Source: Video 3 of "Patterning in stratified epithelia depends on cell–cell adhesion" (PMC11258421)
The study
The authors grow HaCaT cells, an immortalised human keratinocyte line, as confluent sheets in high-calcium medium with 10% FBS, and ask what controls how the cells are arranged in space. They vary culture conditions, including when the medium is changed, and observe the sheets over several days.

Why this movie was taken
It is the high-magnification view of a sheet after its medium was replenished; another movie shows the same kind of experiment at lower magnification. Phase contrast, one panel, no fluorescent marker, so there are no colours to read. No drug treatment or gene knockout is mentioned for this movie. Live imaging was done at 37°C and 5% CO2 on a Keyence microscope. The printed clock is in hours and minutes and runs from 00:00 to 11:45; about 48 distinct frames implies roughly 15 min per frame (inferred, not stated). No scale bar is visible in the first and last frames. The exact culture day, and the delay between replenishment and 00:00, are not given in the text available.

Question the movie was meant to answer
What do the individual cells, and the local cell density, do in the hours after medium replenishment, if anything?

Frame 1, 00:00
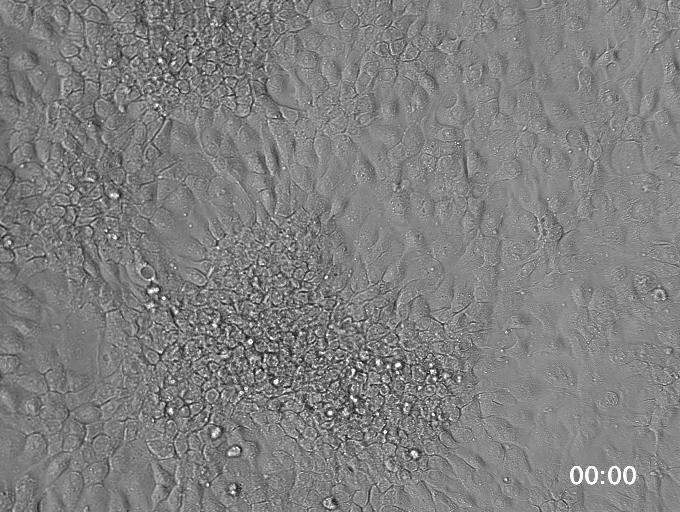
HaCaT keratinocytes form a living sheet in which each cell grips the substrate through integrins and its neighbours through cadherin-based junctions. In high calcium, E-cadherin and desmosomal cadherins engage, so actomyosin pull in one cell is passed to the next, and cells can crowd or spread together without the sheet breaking. Serum supplies growth factors and lipids that, in other epithelial work, stimulate motility and contractility; cells use these up between feeds. The movie asks whether fresh medium makes cells move and changes local density.

At 00:00 the sheet is already strongly uneven. Keratinocytes are packed into a large central patch and another toward the upper edge, where small cell outlines and strong phase contrast suggest taller, perhaps partly stratified cells. Between and beside the patches, cells are broad, flat and faintly outlined, yet the sheet looks largely continuous. At the upper border of the central patch, elongated cells point toward it, as if stretched between the two states, though a still frame cannot show whether they are pulling, being pulled or migrating. Bright round bodies over the dense areas are probably dying, shed or dividing cells. Because the delay since feeding is unknown, this pattern may predate replenishment or already include an early response.

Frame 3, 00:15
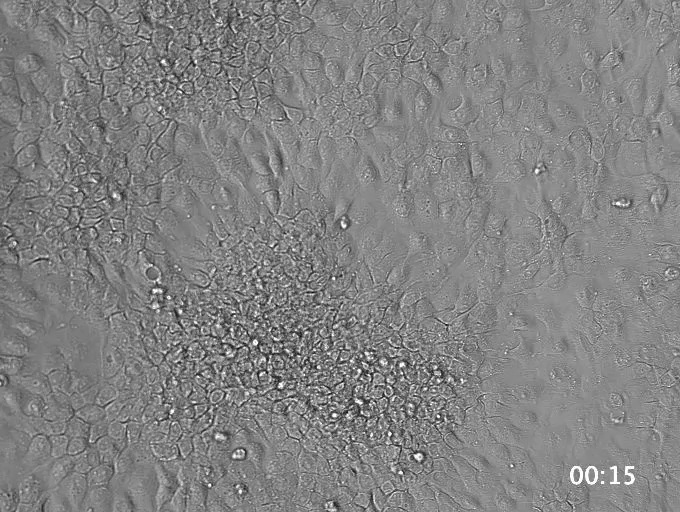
The keratinocyte sheet keeps its arrangement over these 15 minutes, but its crowded patches are already beginning to loosen. Crowded patches still look crowded, the broad cells between them remain flat, and the elongated cells still point into the central patch. Recognisable cells, including the ring-shaped one beside that patch, keep the same neighbours. Most of their displacement is a shift common to the whole field, probably stage drift. Once that is removed, a slight outward spread remains: the central patch gains about 2% in area and the upper one about 3%. Cadherin junctions and substrate adhesions probably keep neighbours together while cells begin to enlarge or slide slightly apart.

A few bright bodies have appeared, one at the upper edge of the central patch and others over the flat region, including a two-lobed one. They are probably shed cells or fragments that drifted in and settled. Mitosis is possible, but mammalian cells usually take longer than 15 minutes to go from flat to visibly dividing. The early spread is too small to see by eye, and nothing here shows whether fresh medium set it off.

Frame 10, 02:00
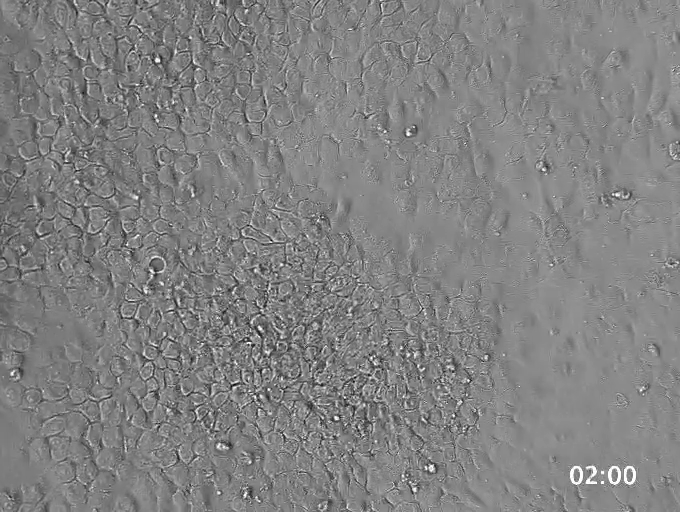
The keratinocyte sheet is now evening out its density: crowded cells are spreading into the territory of their flat neighbours. Since 00:15 the central patch has grown in area by about a fifth and the upper one by nearly a third, and the central patch's tight packing has opened into larger, separately outlined polygons. The flat gap between the patches is compressed from both sides. Compact cells now occupy much of it, and the elongated cells that bridged it are mostly no longer distinct. The change is progressive and obvious by 01:15, too fast for division to explain.

Crowded cells probably relax and enlarge their substrate contact as contractile tension falls or protrusion increases, with junctions remodelling while the sheet stays continuous. In other quiescent HaCaT sheets, serum raises traction and tension before the cells move [PMC9371707], so relaxation is not the only reading. Cells leaving an upper layer could also contribute. A focus shift may soften contrast, but would not produce this rearrangement.

One bright body travels several cell widths outward from the patch edge across flat cells that stay almost still beneath it. It is therefore a loose cell or fragment rolling or crawling over the sheet, not a marker of cell flow. Without an unfed control here, timing alone cannot credit the fresh medium.

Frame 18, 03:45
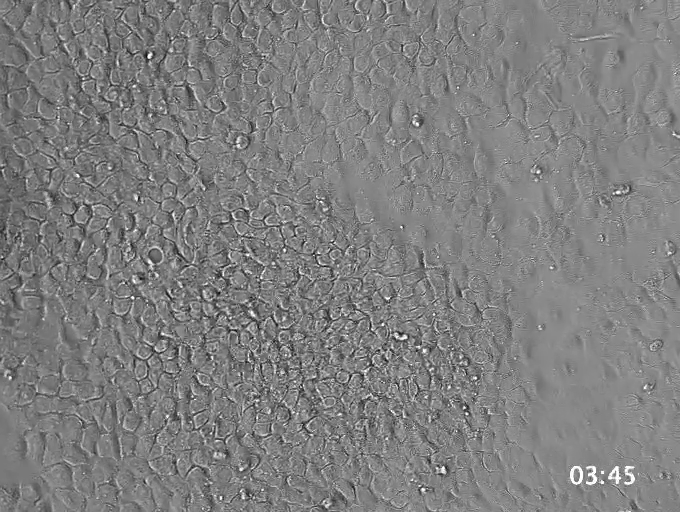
The crowded keratinocytes continue to spread, and the density difference across the sheet keeps softening. Within the central patch, the jumbled, granular interior clears gradually into separately outlined polygons, especially from 03:00. Small bodies resting on its upper and lower margins steadily separate, by roughly a tenth of their distance, so the patch is probably expanding in-plane and carrying them outward; a focus change alone would not do this.

Toward the upper-left crowded area, the intervening cells now form a nearly continuous mosaic. Some previously faint cells beyond it also gain clear borders, probably because they are narrowing or thickening as neighbours press in. The far flat region changes less, as expected if expansion is passed cell to cell through junctions. Pushing by relaxing crowded cells and pulling by protrusive cells remain indistinguishable here.

A rounded body appears between the patches by 02:45 and persists; it could be mitotic or shed, but no division is seen.

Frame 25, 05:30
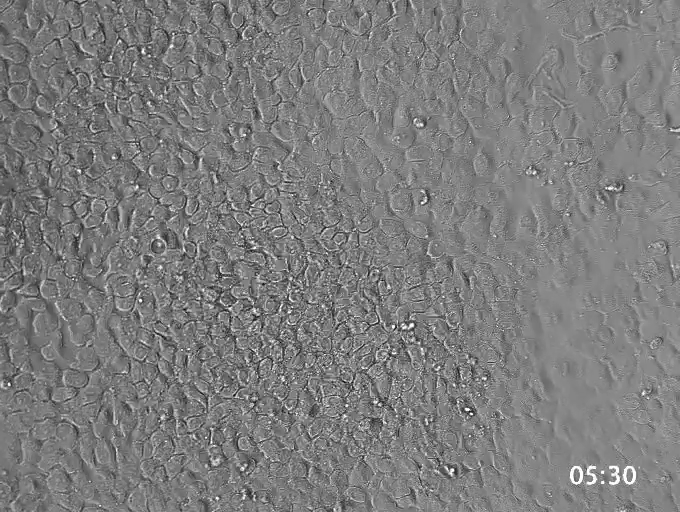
The keratinocyte sheet keeps evening out, and its flat cells are increasingly drawn into the mosaic. The central patch still expands, by about 12% in area over this interval, while the patch at the upper edge has almost stopped. The smooth wedge along the upper margin of the central patch gradually gains outlined cells, and broad cells on the patch's far side also acquire clear borders, so the patch edge is harder to define. Bodies at the margin facing the large flat region move outward slightly, while those farther out stay put or shift a little the other way. This differential movement argues against stage drift, and the wedge and far flat cells have begun to lose area, by roughly 5%. Expanding cells therefore appear to be compressing their flat neighbours, probably through intact junctions. A flat band remains there and the patch core is still compact, so density is not yet uniform.

The rounded body between the patches loses its bright, rounded form by about 04:30. It may have detached or respread, but no daughter pair is resolved. The ring-shaped structure changes only briefly: bright material lies inside it and part of its rim fades between about 04:45 and 05:15, but by 05:30 it is again a clear ring of about its former size. A lasting loss of fluid is therefore unlikely; something probably passed over it or moved within it.

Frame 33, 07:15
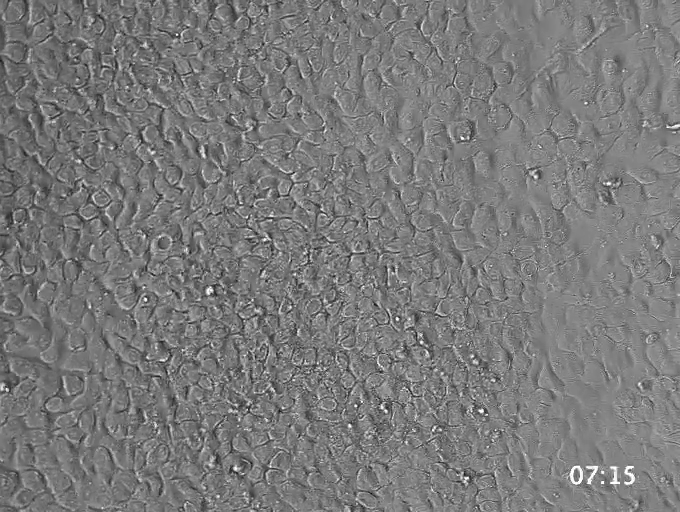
The expanding keratinocytes continue to press into the flat territory, and its cells are joining the mosaic. The central patch gains roughly another 13% in area while the wedge along its upper margin loses about as much and the far flat cells lose rather less. Toward the upper part of the flat region, cells that were barely outlined at 05:30 gradually become a network of clear polygons by 07:15, while the core of the central patch grows less distinct from its surroundings. Bodies resting on the patch's outer margin keep moving outward, whereas those on the far flat cells stay nearly fixed or shift slightly the opposite way. This supports the compression reading: flat cells narrow and probably thicken, which would sharpen their phase outlines. A smooth band still lies between the two groups, so equalisation is incomplete.

A bright body above the patch seems to jump outward between 06:30 and 06:45, far more than nearby cells; it probably rolled or was replaced by another, so it does not measure tissue flow. Another bright body appears inside the patch from about 06:15, possibly an extruded cell. The ring persists as a clear, round structure of unchanged size, so whatever it encloses is stable over this interval.

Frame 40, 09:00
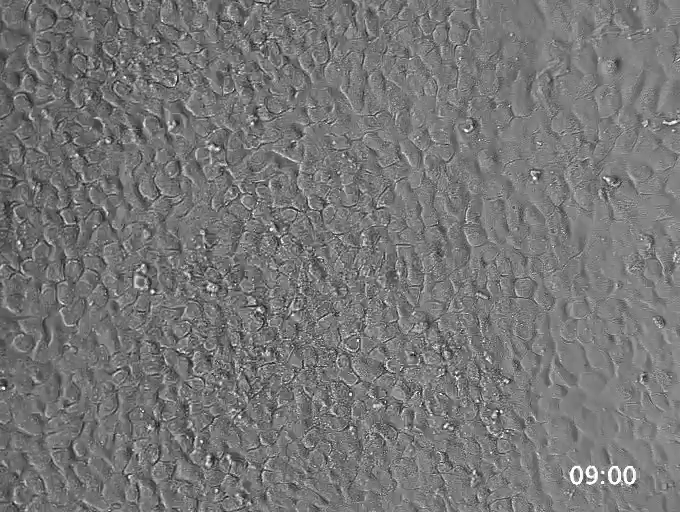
The keratinocyte sheet keeps levelling its density. The central patch gains about another 11% in area, but its spreading tapers to about half its rate by 09:00, whereas the far flat cells go on narrowing and lose about a tenth of their area. Expansion may be slowing as crowded cells approach a preferred spacing, or as compressed neighbours resist more. Cells in the smooth wedge above the central patch progressively gain clear polygonal borders, leaving few broad, unoutlined cells there by 09:00. Small bodies on the outer patch margin again shift slightly outward while those on the far flat cells largely hold position, so the compression reading still fits. The band between them is narrower and contains more outlined cells, but remains smoother than the patch. Its core still looks granular, so the sheet is not yet uniform.

The ring-shaped structure is clearly failing: it looks intact until 07:45, turns angular at 08:00, opens by 08:15, becomes irregular by 08:30 and is a compact, thick-rimmed body with small fragments by 09:00. As it breaks up it moves away from the wedge, along the patch's flank, by two to three of its own diameters, while a bright body nearby barely moves, so this is not sheet flow. A dying, vacuolated or extruding cell, now loose on the surface, is more likely than a lumen simply losing fluid. No gap opens where it was, so neighbours probably maintain or reseal the sheet.

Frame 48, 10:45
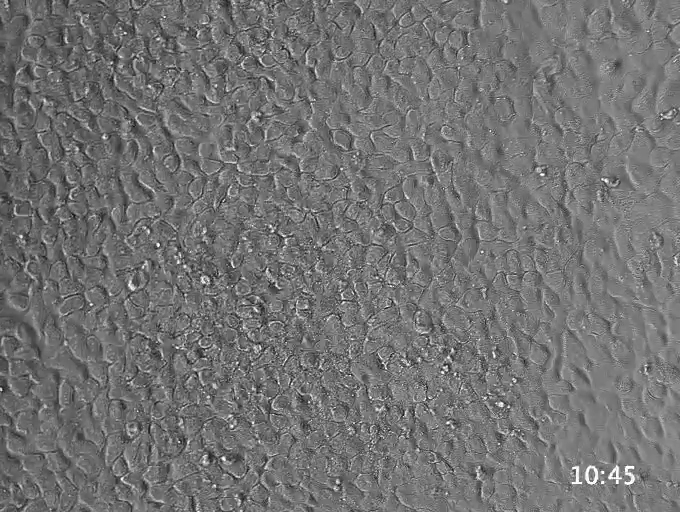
The keratinocyte sheet is still levelling its density, but the movement is dying away. The central patch gains only about 5% in area, nearly all of it before 10:15, and the far flat cells lose about 7%. More cells in the band beyond the central patch now have polygonal borders, especially toward its upper part, while its lower part stays smooth. A body resting in the band moves slightly closer to a nearly stationary pair farther out, consistent with continued mild compression. The patch core keeps some granularity. On the opposite flank a small smooth area persists among outlined cells, but the tissue there shows no net gain or loss of area, so it is best read as flat territory not yet filled in. The slowing suggests that the forces driving the redistribution are coming close to balance.

A bright rounded body above the band is present at 09:15 and gone by 09:45, leaving no visible gap, so it was probably a loosely attached, shed cell. The bright profile left beside the patch by the failing ring is itself ring-like at 09:15, then narrows and elongates from 10:00 while keeping its place. Neighbours may be squeezing it, or it may be a dying cell changing shape; its identity remains uncertain.

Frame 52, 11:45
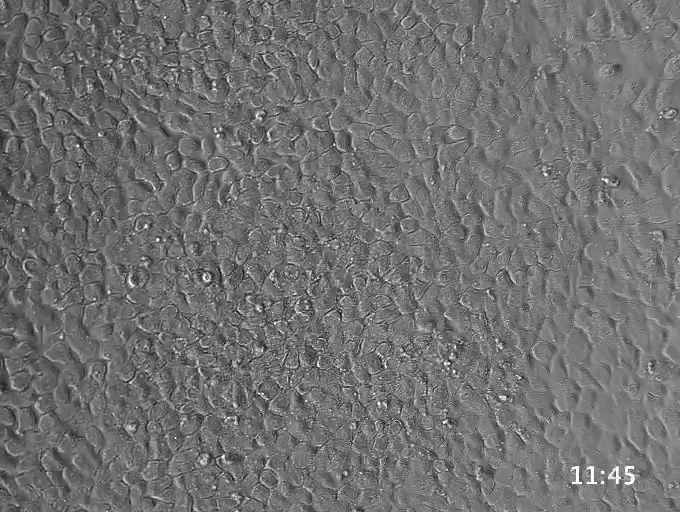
The keratinocyte sheet ends the movie much more even than it began, and its large-scale movement has almost stopped. Over this last hour neither the central patch nor the far flat cells change area by more than about 1%, and bodies on the far flat cells stay in place, so compression by an expanding patch is no longer detectable. What remains is local: on the flank opposite the band, the smooth area shrinks from about 11:15 as outlined polygons occupy most of it and the tissue there contracts by about 3%. The lower band also gains some cell outlines. Cells are probably still adjusting shape and height after the main redistribution has ended.

The narrowed bright structure beside the patch rounds up again, which weakens the idea that neighbours were steadily squeezing it out; its identity remains unresolved.

Some core granularity and smooth territory persist, so levelling is incomplete. Over nearly 12 hours the central patch has roughly doubled its area while flat territory has lost about a quarter to a third. Spreading and junction-coupled displacement explain this better than division, since no clear daughter pairs were resolved. This movie has no unfed control. In the study's companion recording, crowded patches expanded in fresh medium with serum but scarcely moved in medium without it, which points to serum as the trigger.

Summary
HaCaT keratinocytes form a mechanically linked sheet: integrins grip the substrate, while calcium-dependent cadherin junctions pass actomyosin forces between cells. Spacing probably reflects a balance of contractility, adhesion and spreading. At 00:00 the sheet was strongly uneven, with crowded patches, possibly partly stratified, beside broad, flat cells. The patches were already spreading slightly in the first 15 minutes and were visibly loosening by 01:15. By 02:00 the central one had opened into larger outlined polygons and compact cells occupied much of the gap to the next patch.

From 02:00 to 05:30 the central patch expanded further and its edge blurred, while the upper patch stopped expanding at about 04:00. The far flat cells held their area until about 03:45, then lost about a quarter of it by 10:45, as expected if expanding neighbours compressed them through intact junctions. From 07:15 to 09:00 flat cells increasingly joined the mosaic. Expansion dwindled after 09:00 and was barely detectable after 10:30. By 11:45 the sheet was far more even, the central patch having roughly doubled in area, with a granular core and some smooth territory remaining. A ring-shaped structure failed around 08:15–09:00 without leaving a visible gap.

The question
The movie answers most of this. After replenishment, crowded keratinocytes spread, the sheet stayed continuous, and local density became more even. The comparison of 00:00 with 03:45 shows the strongest loosening; 05:30 and 09:00 show flat territory being incorporated; 11:45 shows a nearly even sheet at rest. Movement of the cell texture itself shows patches expanding and flat territory being compressed. Division is unlikely to explain the early change, and no clear daughter pairs were resolved.

This movie alone does not show that fresh medium caused the change: it has no unfed control or pre-feeding sequence, and the delay before 00:00 is unknown. The study's other recordings help. Without a medium change a sheet became patchy over three days; after replenishment crowded patches expanded in medium with serum and scarcely moved in medium without it. Serum is therefore the likely trigger, in line with other work in which serum set quiescent HaCaT sheets in motion after a burst of traction [PMC9371707]. Without nuclear labels, density was judged from outlines and tissue movement, not counted.

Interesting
1. Expansion built up and then faded, without an initial burst. The central patch grew about 2% in the first 15 minutes, about 3.5% per 15 minutes near 02:00, rose again modestly near 07:15, and nearly stopped after 10:30; the upper patch finished by about 04:00. Feeding may switch on a slow change in contractility, adhesion or protrusion that runs until spacing is balanced. Confidence: moderate for the timing, low for the mechanism. Test: measure traction and junction tension before and after feeding, with and without serum and myosin inhibition.

2. Compression reached the far flat cells late. The gap between the patches narrowed at once, whereas cells farther out kept their area until about 03:45 and then shrank as their outlines sharpened. The sheet may transmit expansion as a slowly advancing front, with drag on the substrate shielding distant cells. The slight early fading of outlines affected crowded and flat areas alike, so it was probably focus rather than flattening. Confidence: moderate for the delay, low for the cause. Test: confocal height and area measurements with membrane and nuclear labels, with altered substrate adhesion.

3. The ring-shaped structure broke up without a visible gap and left a bright profile that moved along the patch's flank, elongated and rounded again. This could be a vacuolated or extruding cell whose neighbours keep the sheet sealed. Confidence: low for its identity, moderate for continuity. Test: membrane, caspase and junction reporters, with a barrier-permeability dye.

